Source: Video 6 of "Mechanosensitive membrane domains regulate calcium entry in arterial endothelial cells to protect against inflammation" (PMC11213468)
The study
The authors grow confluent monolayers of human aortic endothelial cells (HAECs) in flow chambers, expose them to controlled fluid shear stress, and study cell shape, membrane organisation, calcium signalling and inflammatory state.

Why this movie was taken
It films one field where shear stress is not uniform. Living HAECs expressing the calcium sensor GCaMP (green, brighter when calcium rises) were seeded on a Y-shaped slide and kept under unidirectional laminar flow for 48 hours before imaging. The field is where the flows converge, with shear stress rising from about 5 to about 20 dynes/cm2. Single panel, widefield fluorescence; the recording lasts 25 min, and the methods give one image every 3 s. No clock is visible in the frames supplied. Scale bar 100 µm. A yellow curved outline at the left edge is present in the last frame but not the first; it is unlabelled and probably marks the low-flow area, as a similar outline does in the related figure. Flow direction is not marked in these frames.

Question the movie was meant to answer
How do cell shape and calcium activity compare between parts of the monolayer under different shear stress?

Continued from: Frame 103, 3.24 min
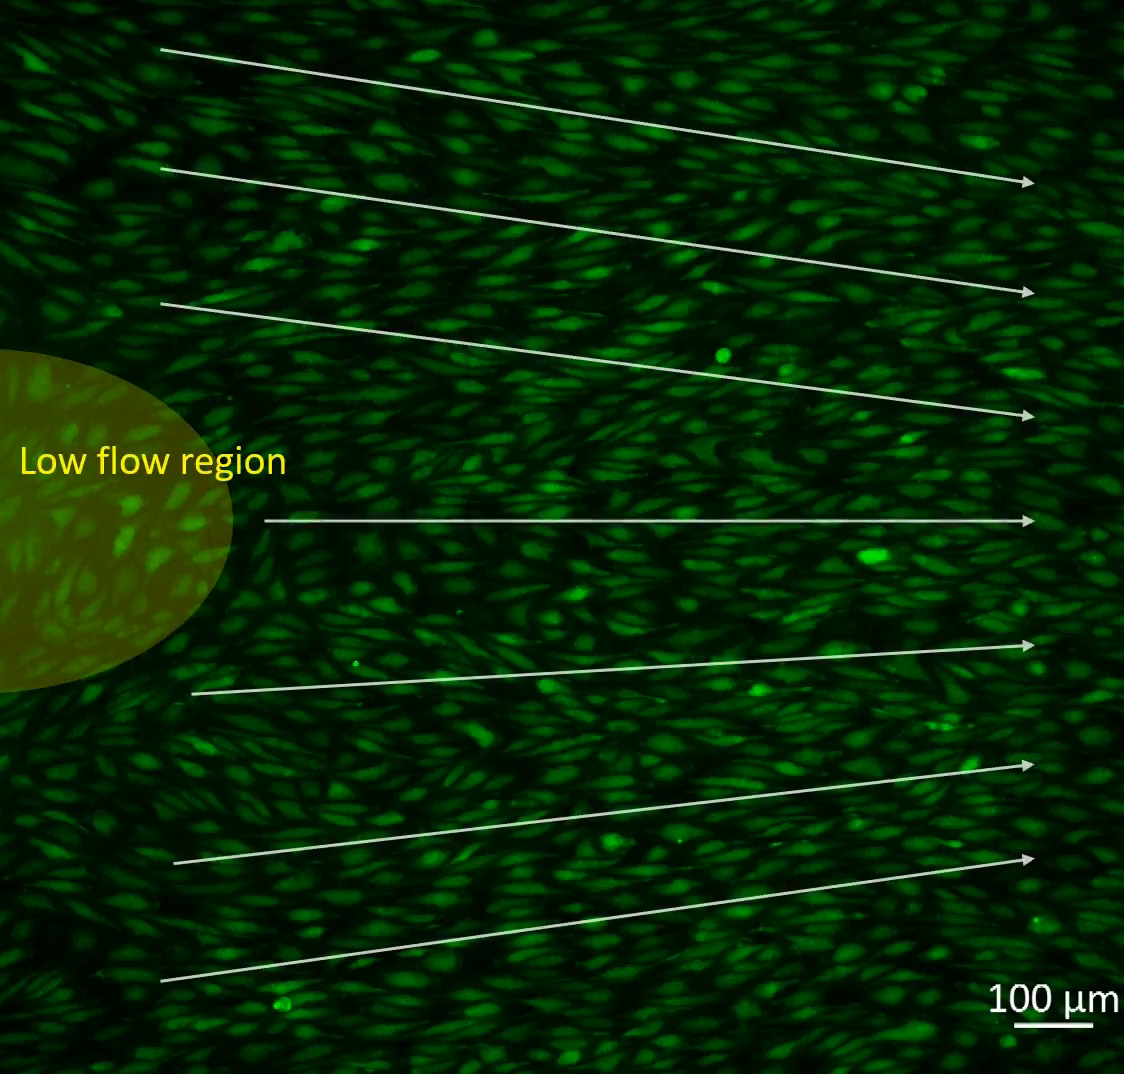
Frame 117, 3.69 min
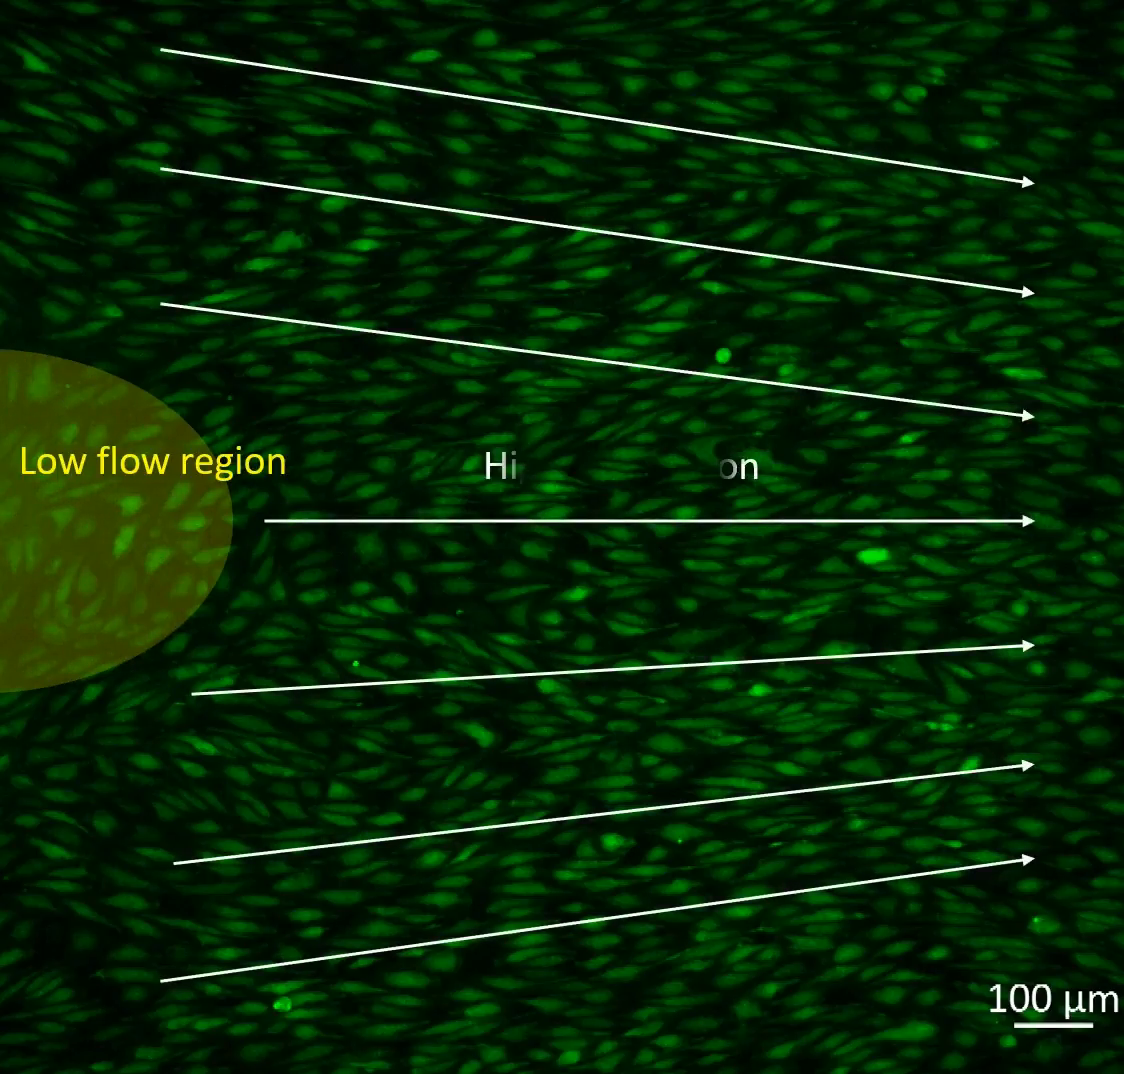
The endothelial cells again show no calcium transient or shape change: the rounded cell, the brightest oval cell and the dim cells between the arrows keep the same GCaMP signal and outlines. This still fits a held image, so calcium activity in the two zones cannot yet be compared.

The new partial lettering, "Hi…on", probably reads "High flow region", so the authors appear to assign the aligned downstream cells to the upper end of the 5 to 20 dynes/cm² range. In other work, about 10 to 20 dynes/cm² is typical of straight arteries, so "high" here probably means healthy arterial shear rather than overload. The two names hide a gradient, however. Just downstream of the pocket, along the middle arrow, several cells remain oval or tilted while cells farther to either side are slimmer spindles. Shear probably recovers gradually along this midline as the streams merge, leaving these cells with a weaker alignment cue, though local packing could also explain their shapes.

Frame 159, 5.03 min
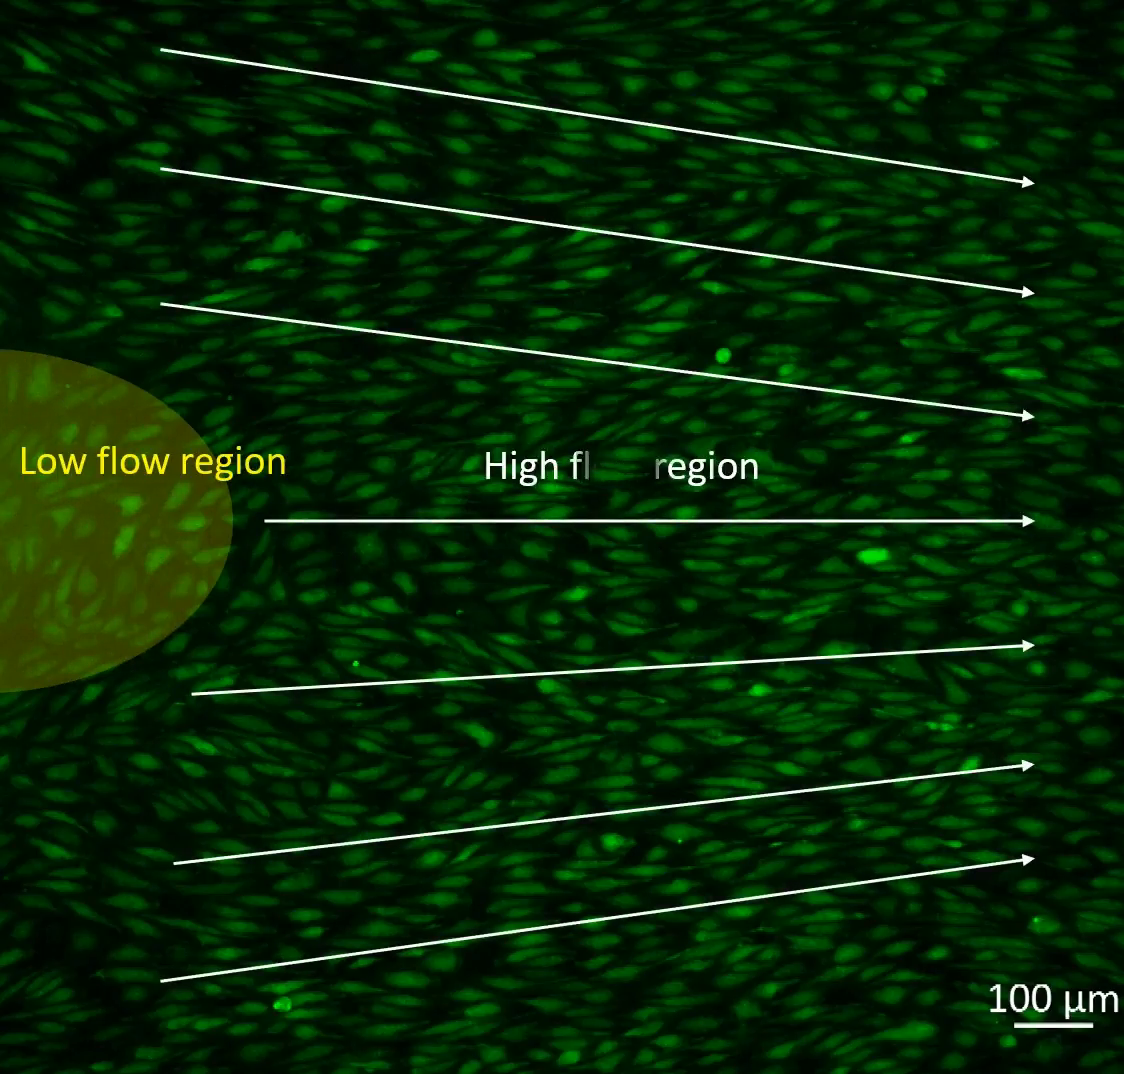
The endothelial cells still show no calcium transient or shape change: the blunt bright cell between the lower arrows, the brightest oval cell and the cells uncovered when the lettering briefly vanishes all keep the same GCaMP signal. The label flashes off and returns, confirming "High flow region". Such exact constancy over a nominal 1.3 min still fits a held image, so neither zone's signalling has been tested.

The high-flow cells do show how alignment is organised. Below the middle arrow, small groups of neighbours share a tilt, some leaning one way across the drawn flow and an adjacent group leaning the other, while cells around them follow it more closely. Orientation therefore seems to be shared locally as well as biased by flow. Cells probably pass tension to one another through VE-cadherin junctions linked to actin, so a patch can settle slightly off the flow axis, although local streamlines could also differ from the arrows.

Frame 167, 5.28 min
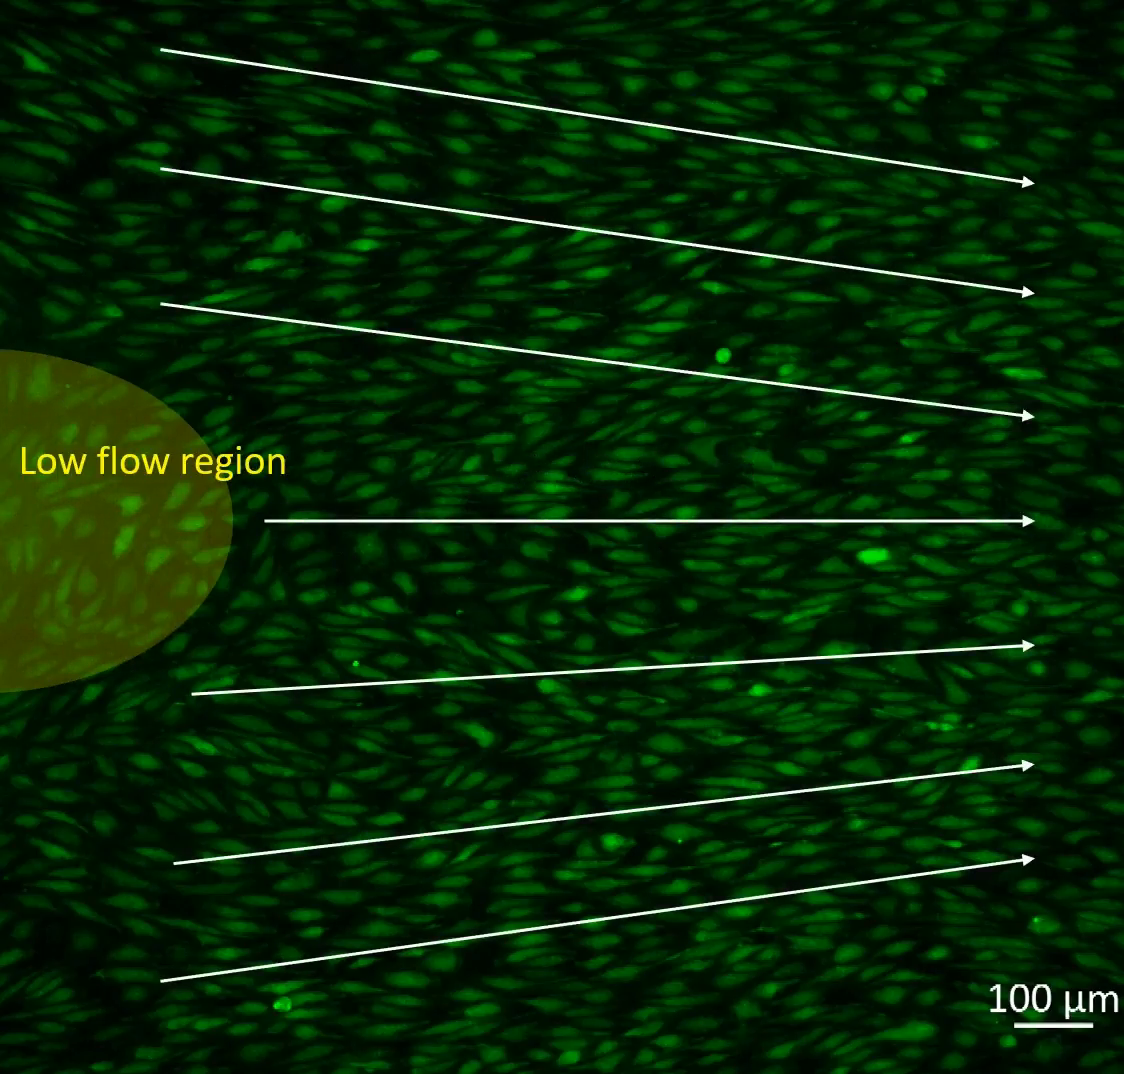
The endothelial cells still show no calcium transient or shape change over these 15 s. The cells uncovered as the "High flow region" label disappears are mostly slim spindles at the same dim GCaMP level as their neighbours, and the blunt, brighter cell lying across the flow farther down keeps its outline and signal. Only the labelling changes, so this is still best read as a held image, with signalling untested in both zones.

The held image also leaves the bright cells unexplained. A cell caught mid-transient, one with lastingly raised calcium and one that simply expresses more sensor or is thicker would all look alike here. Once live frames run, a transient should fade within tens of seconds in most endothelial cells, judging from other work, whereas high expression should persist. The comparison between zones therefore needs each cell's change from its own baseline, not its brightness now.

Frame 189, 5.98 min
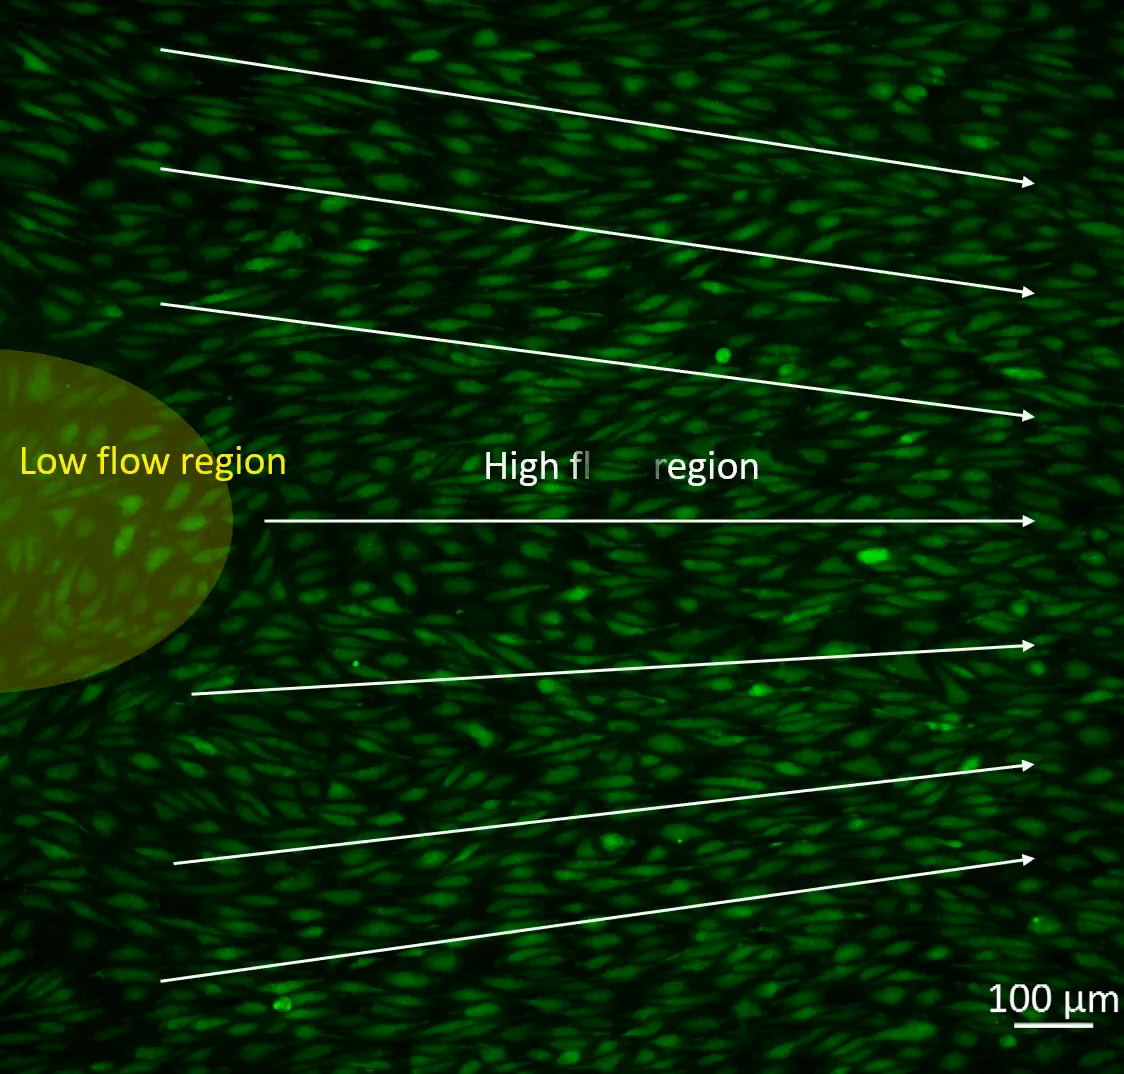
The endothelial cells still show no calcium transient or shape change. Between the middle arrows, the rounded bright cell, the slim spindles and the oval cells below them keep the same GCaMP signal and outlines while the "High flow region" label is drawn in again. This remains best read as a held image, so neither zone's signalling has been tested.

The cells' own signal does qualify the shape reading. Many are brightest over a plump middle and fade into thin tips, probably because widefield fluorescence adds up through cell depth and an endothelial cell is thickest around its nucleus. The dark spaces between them are therefore probably mostly thin, overlapping cell margins, as expected in a confluent sheet, rather than gaps. GCaMP may thus understate each cell's full length and spread. The difference in orientation between zones should be more secure than any exact elongation, which would need a junction marker such as VE-cadherin.

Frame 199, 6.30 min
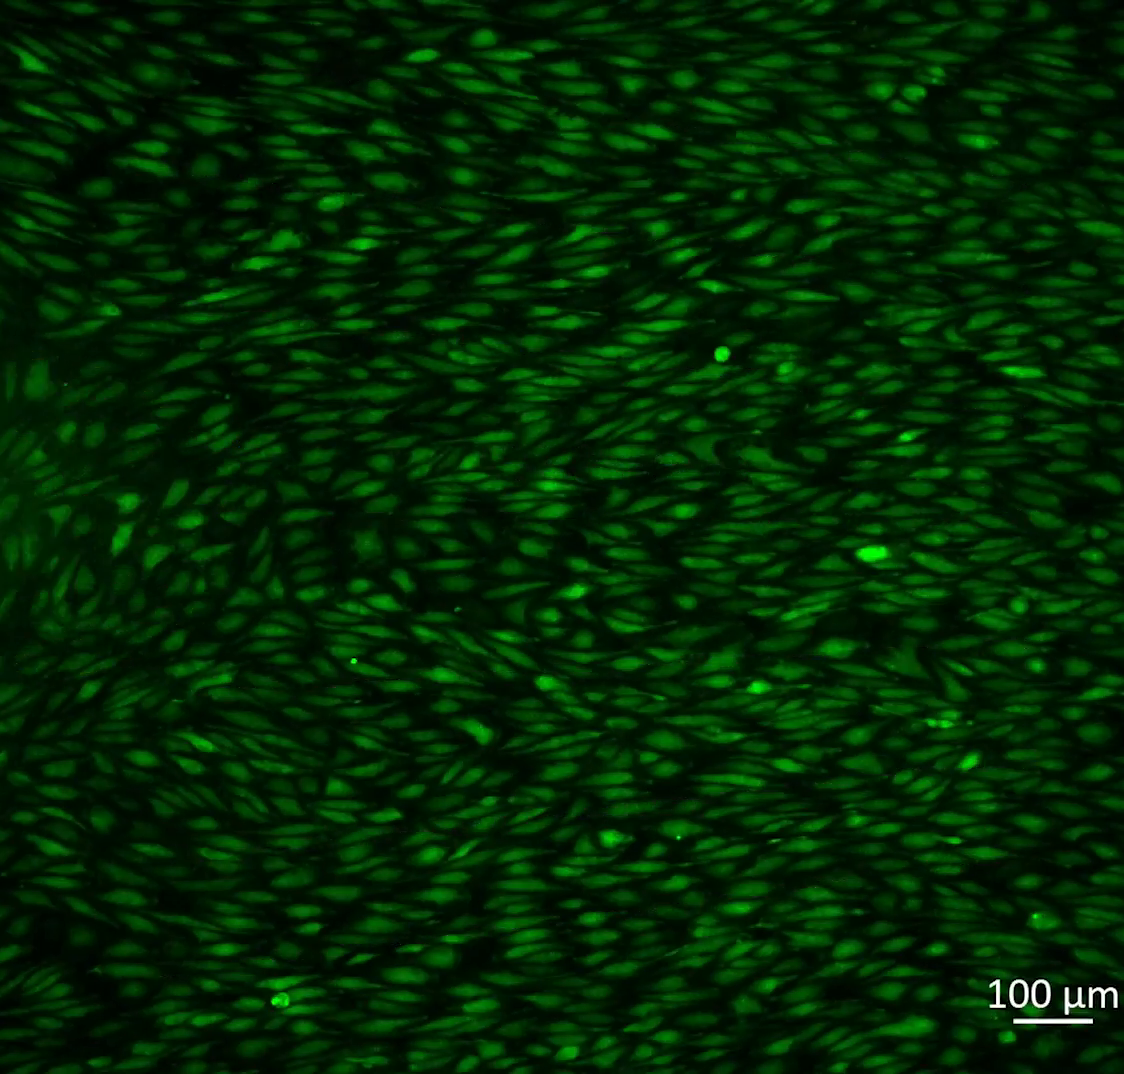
The endothelial sheet shows no distinct calcium transient or shape change as the annotations disappear. GCaMP looks brighter across nearly the whole field at once, by about 14%, but a real calcium rise would probably differ between cells or spread from some to others. Here the rank order is preserved: the brightest oval cell, the rounded cell and the bright pair in the pocket still stand out from the same dim neighbours. The whole image, scale bar included, also shifts slightly, so an editing cut explains the brightening better.

Live frames probably start here. A small bright streak on a thin process between aligned cells is present in both the labelled image and this one, which suggests that the held image was a copy of the recording's first image. If so, the time spent on labels does not belong to the cells' 25 min.

Without the shading, pocket cells show resting GCaMP broadly like that of the aligned cells, so any difference in calcium activity probably lies in how often, or where in the cell, they signal rather than in a large baseline offset. Their short, variably tilted bodies are also clear, confirming that the disorder belongs to the cells and not the overlay. The haze at the pocket's upstream edge is probably out-of-focus light near the fork, so it should not be counted as raised calcium.

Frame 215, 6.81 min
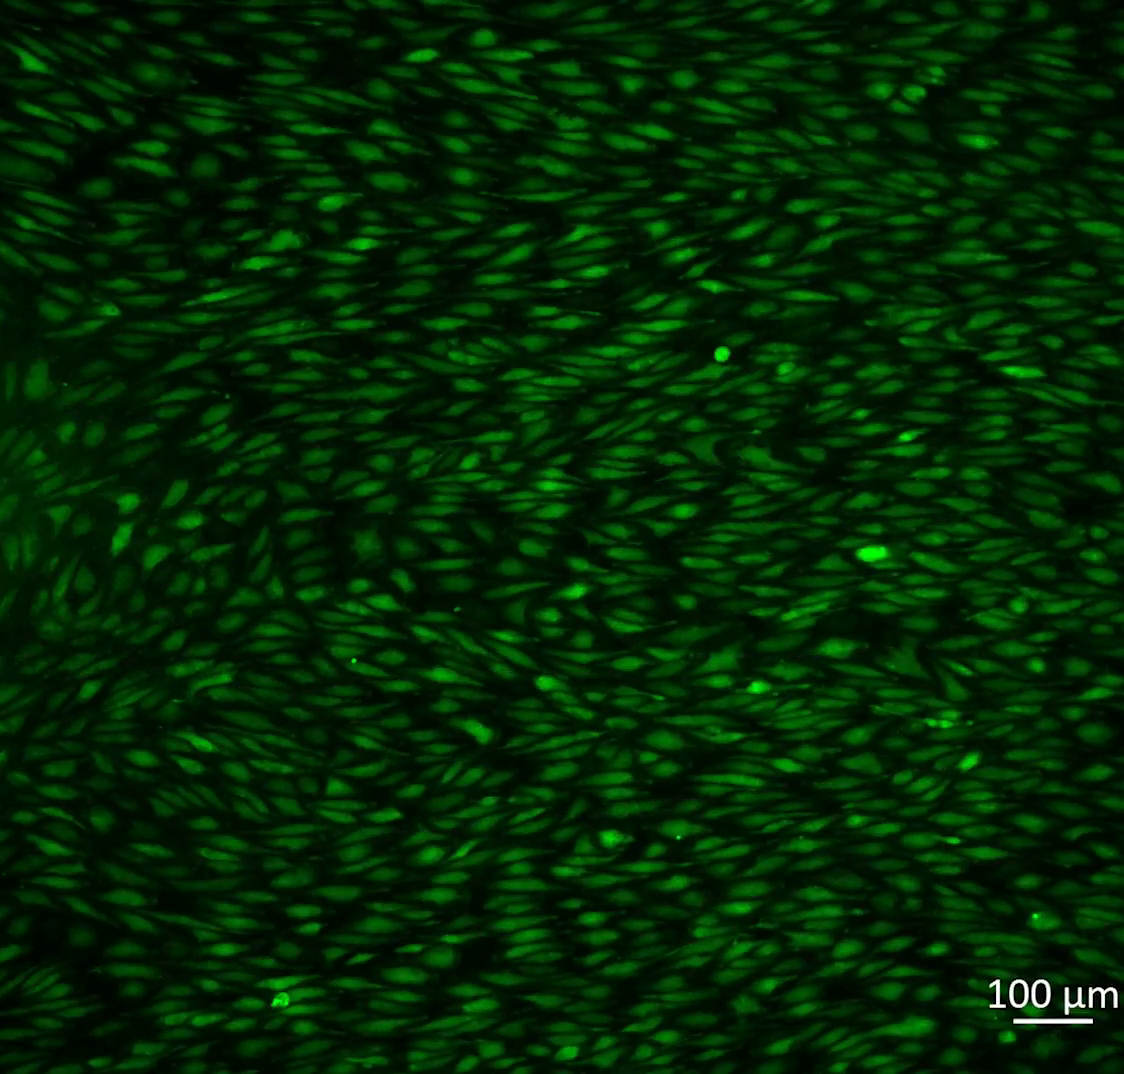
The endothelial cells begin to show local signals at their ends while whole cells stay near resting calcium. Roughly ten small bright spots appear or vanish among the aligned cells in this short interval, none of them in the low-flow pocket. One lights a thin process between aligned cells well downstream of the pocket, stays in place for a single recorded image and is gone in the next; the streak present when the recording started has also gone. No whole cell flashes and no wave passes between neighbours.

The recording is now live, but slowly sampled: the picture is renewed only in steps, about 15 s apart if these roughly 100 images span the 25 min recording. Each spot therefore lasts less than about half a minute. A particle carried freely at this shear would probably streak far across the field during an exposure, so compact spots that hold their place fit either local calcium entry or debris briefly caught. Recurrence at one cell end would favour calcium.

One round bright dot near the pocket's lower edge is different: it stays through every image and is probably attached debris. The brightest oval cell and the pocket's bright pair also hold their signal, which favours high sensor expression, thickness or lastingly raised calcium. The sheet's overall GCaMP does not fade here.

